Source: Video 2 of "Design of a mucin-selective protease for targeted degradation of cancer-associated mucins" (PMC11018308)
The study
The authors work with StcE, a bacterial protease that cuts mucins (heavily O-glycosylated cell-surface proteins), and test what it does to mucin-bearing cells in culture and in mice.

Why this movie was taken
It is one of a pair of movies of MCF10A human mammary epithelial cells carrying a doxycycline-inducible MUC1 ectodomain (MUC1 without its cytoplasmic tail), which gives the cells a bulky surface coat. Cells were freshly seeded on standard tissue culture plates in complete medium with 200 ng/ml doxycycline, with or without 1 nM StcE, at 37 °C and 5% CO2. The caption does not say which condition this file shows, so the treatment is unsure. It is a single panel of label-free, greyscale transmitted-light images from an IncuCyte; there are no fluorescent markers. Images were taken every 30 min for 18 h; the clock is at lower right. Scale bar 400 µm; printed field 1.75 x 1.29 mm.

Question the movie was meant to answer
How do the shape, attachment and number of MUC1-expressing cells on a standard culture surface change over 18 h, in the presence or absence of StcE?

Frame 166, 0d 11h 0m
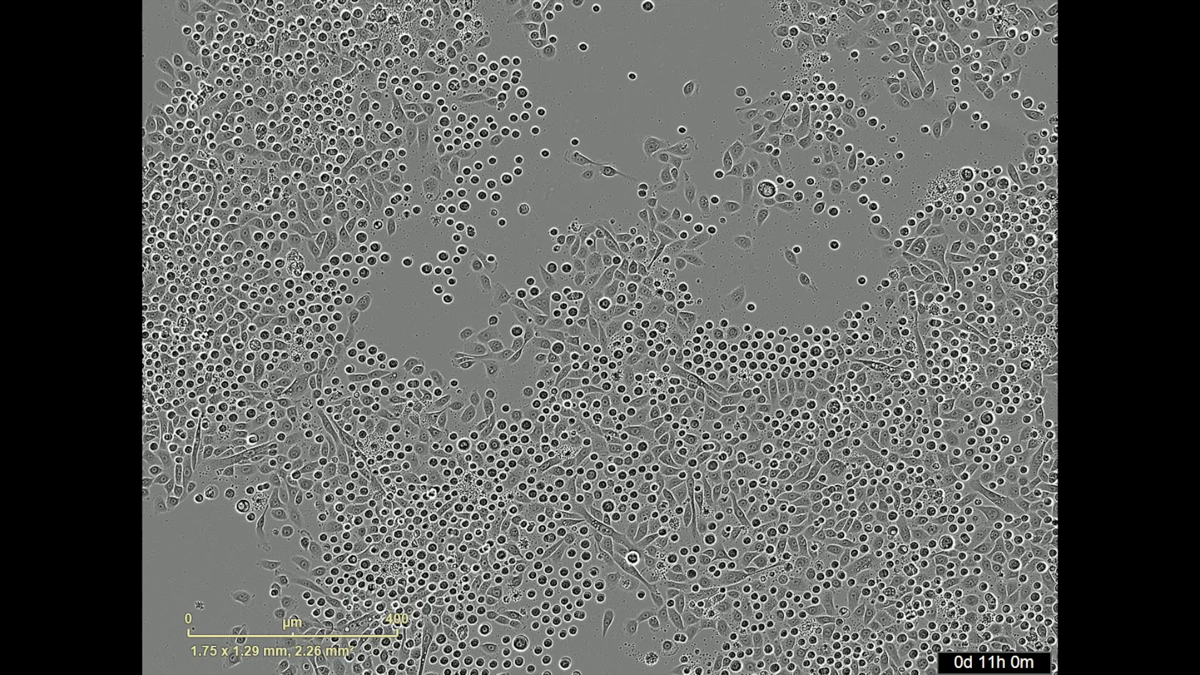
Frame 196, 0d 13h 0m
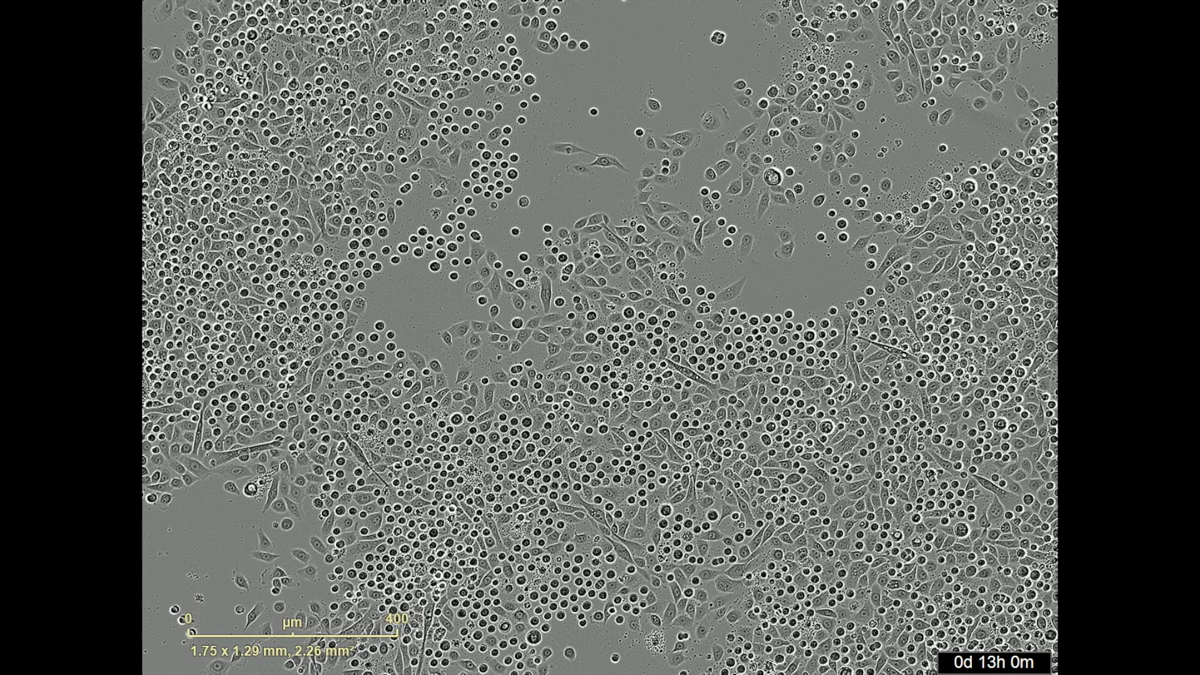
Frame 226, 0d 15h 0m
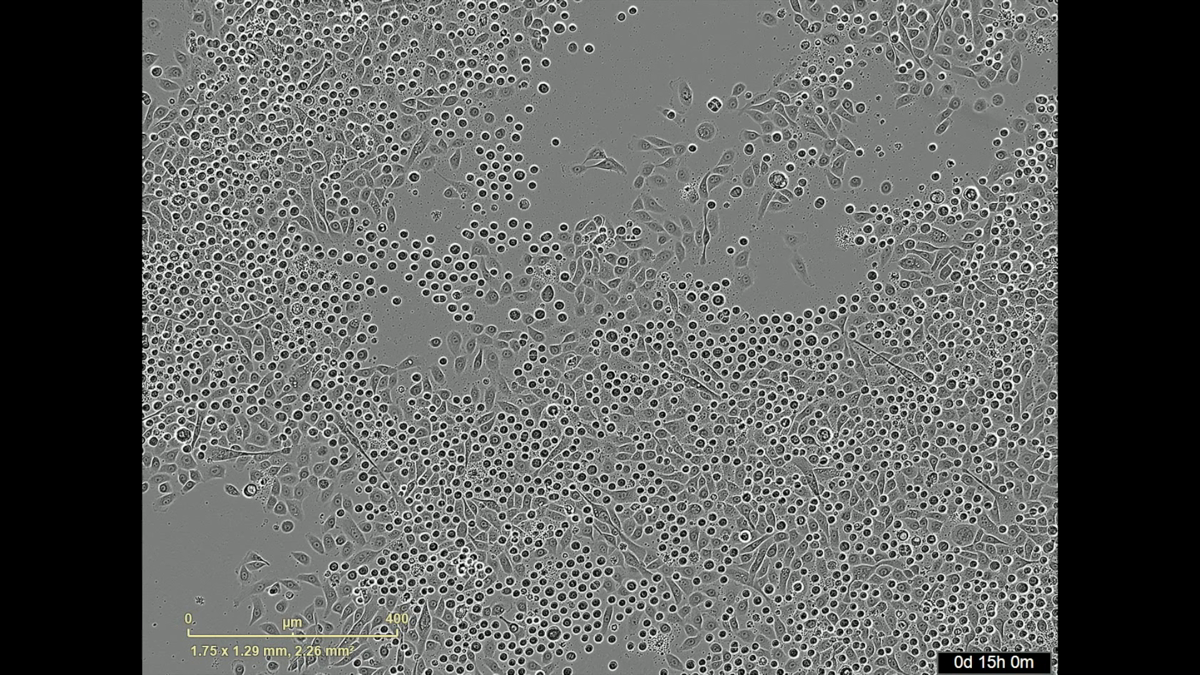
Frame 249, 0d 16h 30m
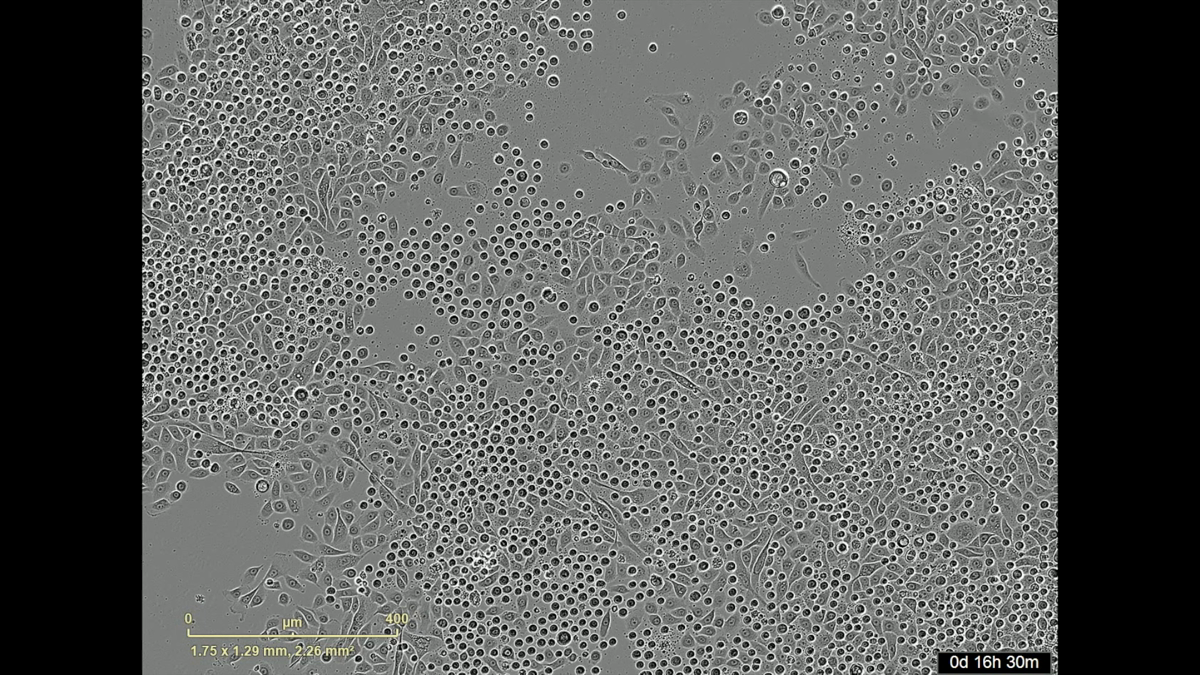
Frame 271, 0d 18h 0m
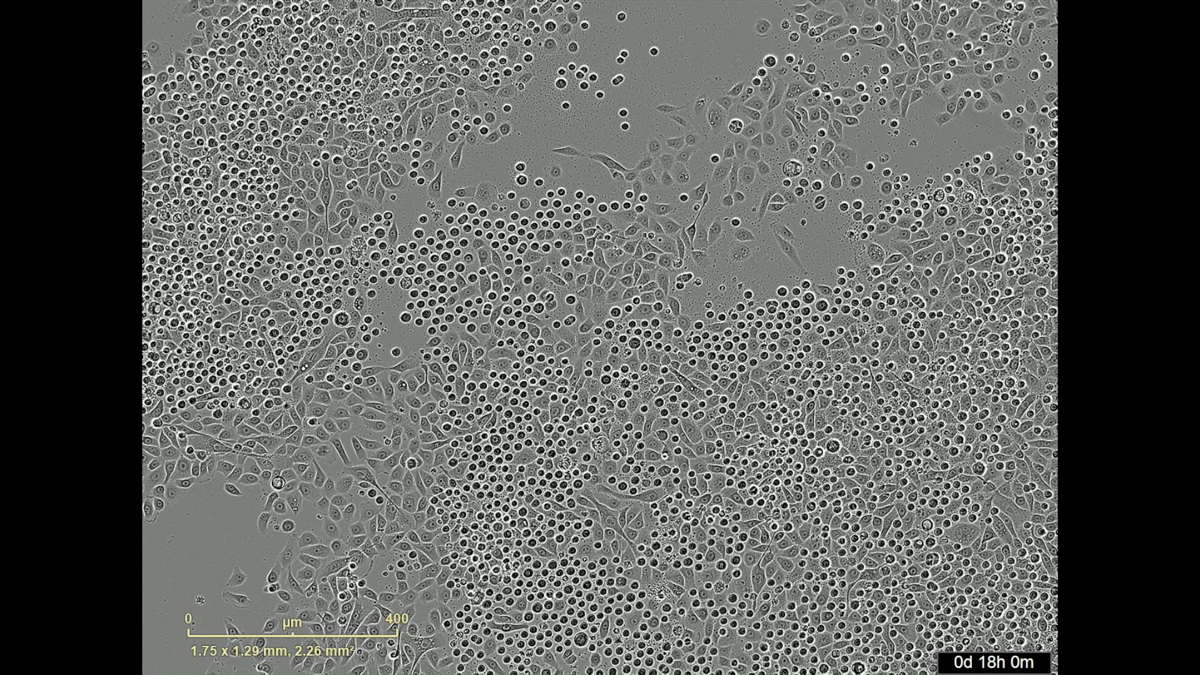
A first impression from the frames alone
Sliding round cells uncover a nearly continuous flat cell layer that was hidden beneath them. Seen: over the last 3 h the round cells withdraw toward the right, and spaced flat cells with clear nuclei appear where they had been. The flat cells keep their places while the round cells move. Inference: attachment was undercounted because two layers overlap, so a round cell count in this assay mixes coat-blocked cells with cells stacked over occupied plastic. The upper layer moves freely over living epithelium, which suggests that mucin coats also lower friction and adhesion between cells, not only between cell and plastic. Fast late spreading is an alternative, but the area is large for 90 min.

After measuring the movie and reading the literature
Round cells slide off an attached cell layer
In one movie, a crowd of loose round cells drifts sideways over three hours and clears an area where flat attached cells could already be seen between the round ones, so most of the flat layer was already there and was not newly formed.

The observation holds, for one event in one movie. From 15 to 18 h round cells beside the lower-left bare plastic withdraw and leave flat, nucleated cells. In the cleared box they fall from 81 to 7; the boxes to the right and above-right gain 38 and 40, other sides lose slightly, and the whole field does not lose round cells. The crowd edge moves about 164 µm, about 55 µm/h.

What could not be tested: there is no depth information, no wash-off, no MUC1-negative control and no true repeat, since video 1 is the same file. Round cells are too alike at 30-min spacing to track singly.

Were the flat cells there first? Late spreading deserves respect, since in video 3 most round cells flatten within 1.5 h. If it were the main source, the free space between round cells at 15 h should look like plastic with halos. It was 98% textured (90% strict), against 33% (11% strict) for round cells over clean plastic at the same hour, 1% for bare plastic and 11-30% for crowds at 0-3 h. Of spots vacated by round cells in the zone, 42 of 46 showed flat texture half an hour later, against 142 of 973 at 0-2 h; spreading in place could also give this, so it supports without deciding.

Evidence against the first reader's wording: the flat cells do not simply keep their places. Matched patches moved 1.9-4 µm per half hour without following the crowd, but only about half matched, and 0 of 66 patches could be chained back from 18 to 15 h. Only a spindle cell was followed throughout. The layer was also not fully hidden, as outlines show between round cells from about 4.5-6 h, nor fully continuous. The raft control degrades after 15 h.

The friction inference goes too far. The paper calls the untreated cells suspended; loose cells may drift over anything, and here they also move over bare plastic. A mucin-specific loss of cell-cell grip is possible but untested. The counting caution is sound and modest: 'suspended' does not describe the large attached population in this movie.

The text and the figures and supplements opened do not report or plot the attached layer or the sliding. Coexisting floating and attached cells of one line are known (PMC8124513); what is left is one example with a MUC1-coated line. Next tests: gentle wash-off counts and an uninduced control.

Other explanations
1. Round cells spreading in place during 15-18 h as the main cause, about 10%. For: in video 3 most round cells flatten within 1.5 h; flat cells could not be chained back to 15 h (0 of 66). Against: 98% prior flat texture, counts rise on the receiving sides, whole-field round count does not fall. Some spreading probably contributes.
2. Texture is only halo and debris, under 5%. For: the raft control box on the centre-left gap read 59-87% over 10-18 h, and even the clean raft rises to 48-69% at 15.5-16 h. Against: at 14-15 h the clean raft reads 15-35%, strict 3-11%, against 98-99% and 87-92% in the zone; flat cells with nuclei are visible by eye.
3. Image shift or focus, under 2%. The speck is fixed to 1-2 px for most of 14-18 h, with one 5 px jump corrected.
4. Passive drift of loose cells by convection, tilt or handling with no change in friction: about 75% as the cause of the motion, inferred. Loose cells also move over bare plastic.
5. Mucin-specific lubrication between cells as a needed ingredient: about 10%, untested.
6. Flat cells crawling in behind the raft: seen, minor.

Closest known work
Nearest opened: PMC8124513: adherent lines (SW620, C33a, HeLa) keep viable floating cells beside attached cells even with free space, and floating cells re-attach. Same: loose and attached cells of one line coexist. Different: spontaneous, no mucin coat, no sliding. PMC11018308 (opened): same movie; StcE settles suspended cells; no layer or sliding. PMC5739539 (opened, selected passages): MUC1 ectodomain and glycopolymer coats change integrin signalling and metastasis; no layering. Abstracts only: PMC4649521 (MUC1 ectodomain and anoikis), PMC12752613 (large glycoproteins excluded from adhesions). Left as new: one example of MUC1-coated round cells drifting off flat cells of the same line. My search on mucin lubrication between cells returned nothing matching; the search covers open titles and abstracts only.

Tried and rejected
First round-cell detector missed many cells and was replaced; two runs gave no output. Point-pattern velocity matching of round cells scored near background because 30-min sampling is too coarse. Registration at 13.5 h was off by about 17 µm and is not used. The first raft control box included flat cells and debris and read 59-87%; a cleaner box was used at 14-15 h, which loses value from 15.5 h as its own texture rises. Patch chains back to 15 h failed, 0 of 66. My earlier sum of +62 to the right used a far box that could be fed from elsewhere; the bordering boxes are now given.

